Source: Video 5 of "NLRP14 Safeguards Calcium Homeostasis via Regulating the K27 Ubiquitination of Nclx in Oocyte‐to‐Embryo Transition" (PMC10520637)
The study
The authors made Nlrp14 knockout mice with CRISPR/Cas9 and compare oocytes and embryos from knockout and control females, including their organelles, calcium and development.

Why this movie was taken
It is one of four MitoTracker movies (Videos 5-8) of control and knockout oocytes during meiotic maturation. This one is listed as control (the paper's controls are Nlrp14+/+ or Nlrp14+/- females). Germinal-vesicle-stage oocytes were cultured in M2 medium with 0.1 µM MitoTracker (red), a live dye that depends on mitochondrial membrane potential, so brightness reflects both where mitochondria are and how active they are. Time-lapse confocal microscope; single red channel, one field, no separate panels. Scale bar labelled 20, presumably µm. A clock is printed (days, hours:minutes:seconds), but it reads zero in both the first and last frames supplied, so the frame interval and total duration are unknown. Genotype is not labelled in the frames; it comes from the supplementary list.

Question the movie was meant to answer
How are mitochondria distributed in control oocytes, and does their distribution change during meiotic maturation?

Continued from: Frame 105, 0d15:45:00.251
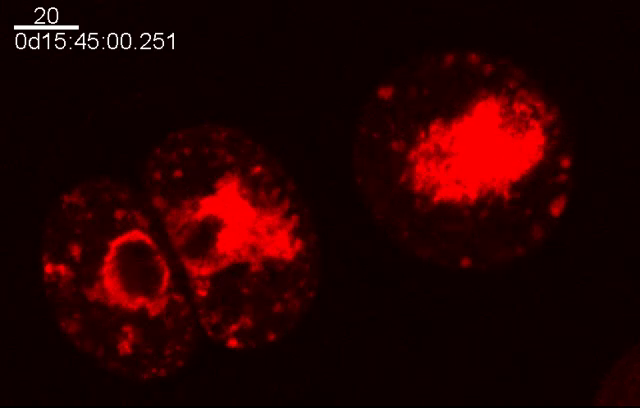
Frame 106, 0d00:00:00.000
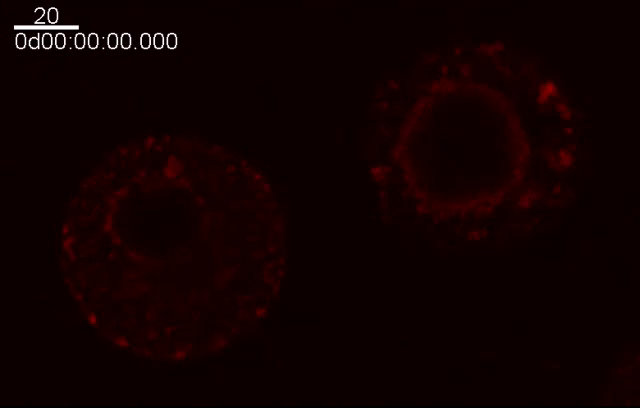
The clock has returned to zero and both oocytes match the opening arrangement, so the movie has restarted; the lower oocyte has not reversed its division.

Set against 15 h 45 min, this start shows the net change. The lower oocyte begins as one cell just over 70 µm across, with an off-centre GV about 25 µm wide and polarized mitochondria scattered through the cytoplasm and beneath the cortex. It ends as two large cells with unequal mitochondrial masses. The upper oocyte's ring starts about 42 µm wide, and its final mass is still about 43 µm at its widest, so mitochondria mostly filled inward, probably around microtubules, rather than the whole ring contracting.

The perinuclear and central signal rises far more than many peripheral clusters, supporting redistribution, although dye uptake, membrane potential and a saturated final signal prevent separating these contributions. The upper oocyte's initial dark zone, about 33 µm or half the cell's width, is best explained by earlier GV breakdown: in the study's other control movie the mitochondria-free zone reaches about half the cell's width only after the nucleus disappears. Without a DNA label here, this remains an inference.

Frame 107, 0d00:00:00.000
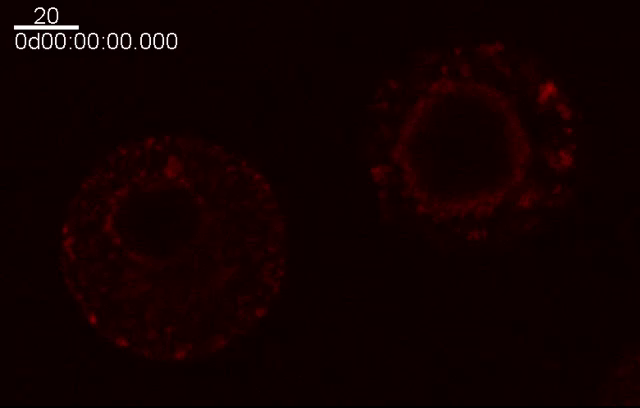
Neither oocyte has changed: the clock still reads zero, and the germinal vesicle (GV), its patchy mitochondrial rim, the cortical clusters and the upper oocyte's ring all keep their positions. The slightly different fine texture is video compression, so it does not show mitochondria moving or changing potential.

The repeated starting point does underline that the two control oocytes do not begin alike. The lower one has polarized mitochondria scattered through its cytoplasm, with only a partial rim around an off-centre zone that is probably an intact GV. The upper one already has a nearly continuous ring around a larger central zone. They probably entered the recording at different stages, the upper one already past GV breakdown, though a difference in starting organization cannot be excluded without a DNA label. The clock therefore measures time in the recording, not time since meiotic resumption, and two cells that differ this much cannot define a typical control timetable.

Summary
Maturing mouse oocytes reposition maternally supplied mitochondria as they resume meiosis. In another mouse study, mitochondria dispersed at germinal vesicle (GV) stage gathered around the spindle after GV breakdown, helped by spindle-associated actin (PMC6959240). At 0 h the lower oocyte has clusters throughout its cytoplasm and a patchy rim around a probable GV, about 25 µm wide. The upper already has an internal ring around a 33 µm zone, so it was probably past GV breakdown. Its ring brightens from the start, and its outer clusters are mostly absorbed between 45 min and 2 h. The lower oocyte's zone moves to the cell centre and its ring closes by 1 h 30 min, probably at GV breakdown. Both rings then stay central for hours. The upper oocyte's mitochondria-free zone becomes oval by 8 h 30 min, probably around an elongating spindle, but later turning and cell rolling obscure its course. The lower zone narrows from about 26 to 19 µm between 9 h 45 min and 13 h 15 min, as its ring thickens inward. That oocyte elongates from about 14 h 45 min, furrows, and forms two similarly large cells by 15 h 45 min. The upper mass moves to within about 6 µm of the cortex at the end, but no division appears in this plane.

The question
The movie answers partly. Mitochondrial distribution clearly changes: scattered and cortical clusters with a partial perinuclear rim (0 h, lower oocyte) become a dense, closed ring (2 h 30 min to 6 h 30 min), then a thicker shell around a smaller zone (13 h 15 min). At division the shell stretches and splits unequally (15 h 15 min to 15 h 45 min). Some clusters stay outside throughout. It cannot establish typical control behaviour: there are two dissimilar cells in one plane, no DNA or spindle label, and one atypical division. The paper's other control movie also shows a mitochondria-free zone that widens after the nucleus disappears and later narrows, but there mitochondria fill the cytoplasm instead of a tight ring, and the zone is already well off centre by 7 h. Brightness also mixes position with dye uptake and membrane potential, and saturates late, so activity changes remain unresolved.

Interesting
1. The lower oocyte divides almost equally around a central spindle-like zone. Spindle migration probably failed, perhaps from imaging stress, or because its mitochondria were packed too tightly: in another study, forcing mitochondria to cluster tightly around the spindle prevented migration (PMC6959240). I am confident of the division, much less of the cause. Imaging unilluminated siblings, and loosening mitochondrial clustering in oocytes with tight rings while following DNA, tubulin and actin, would test this.

2. One daughter cell keeps about twice the densely packed mitochondrial area of the other, although its section is only about a quarter larger. My confidence is moderate, because this is one plane and the signal is near saturation. Z-stacks with a potential-independent mitochondrial reporter would test it.

3. The lower oocyte's lateral aggregate stays outside the ring, with nearly constant size, for over 11 hours, while the upper oocyte's large clumps are absorbed by 2 h 30 min. Mitochondrial pools may differ in motor attachment or anchoring; my confidence is moderate. Photoactivating single clusters and disrupting dynein, microtubules or actin would test this.

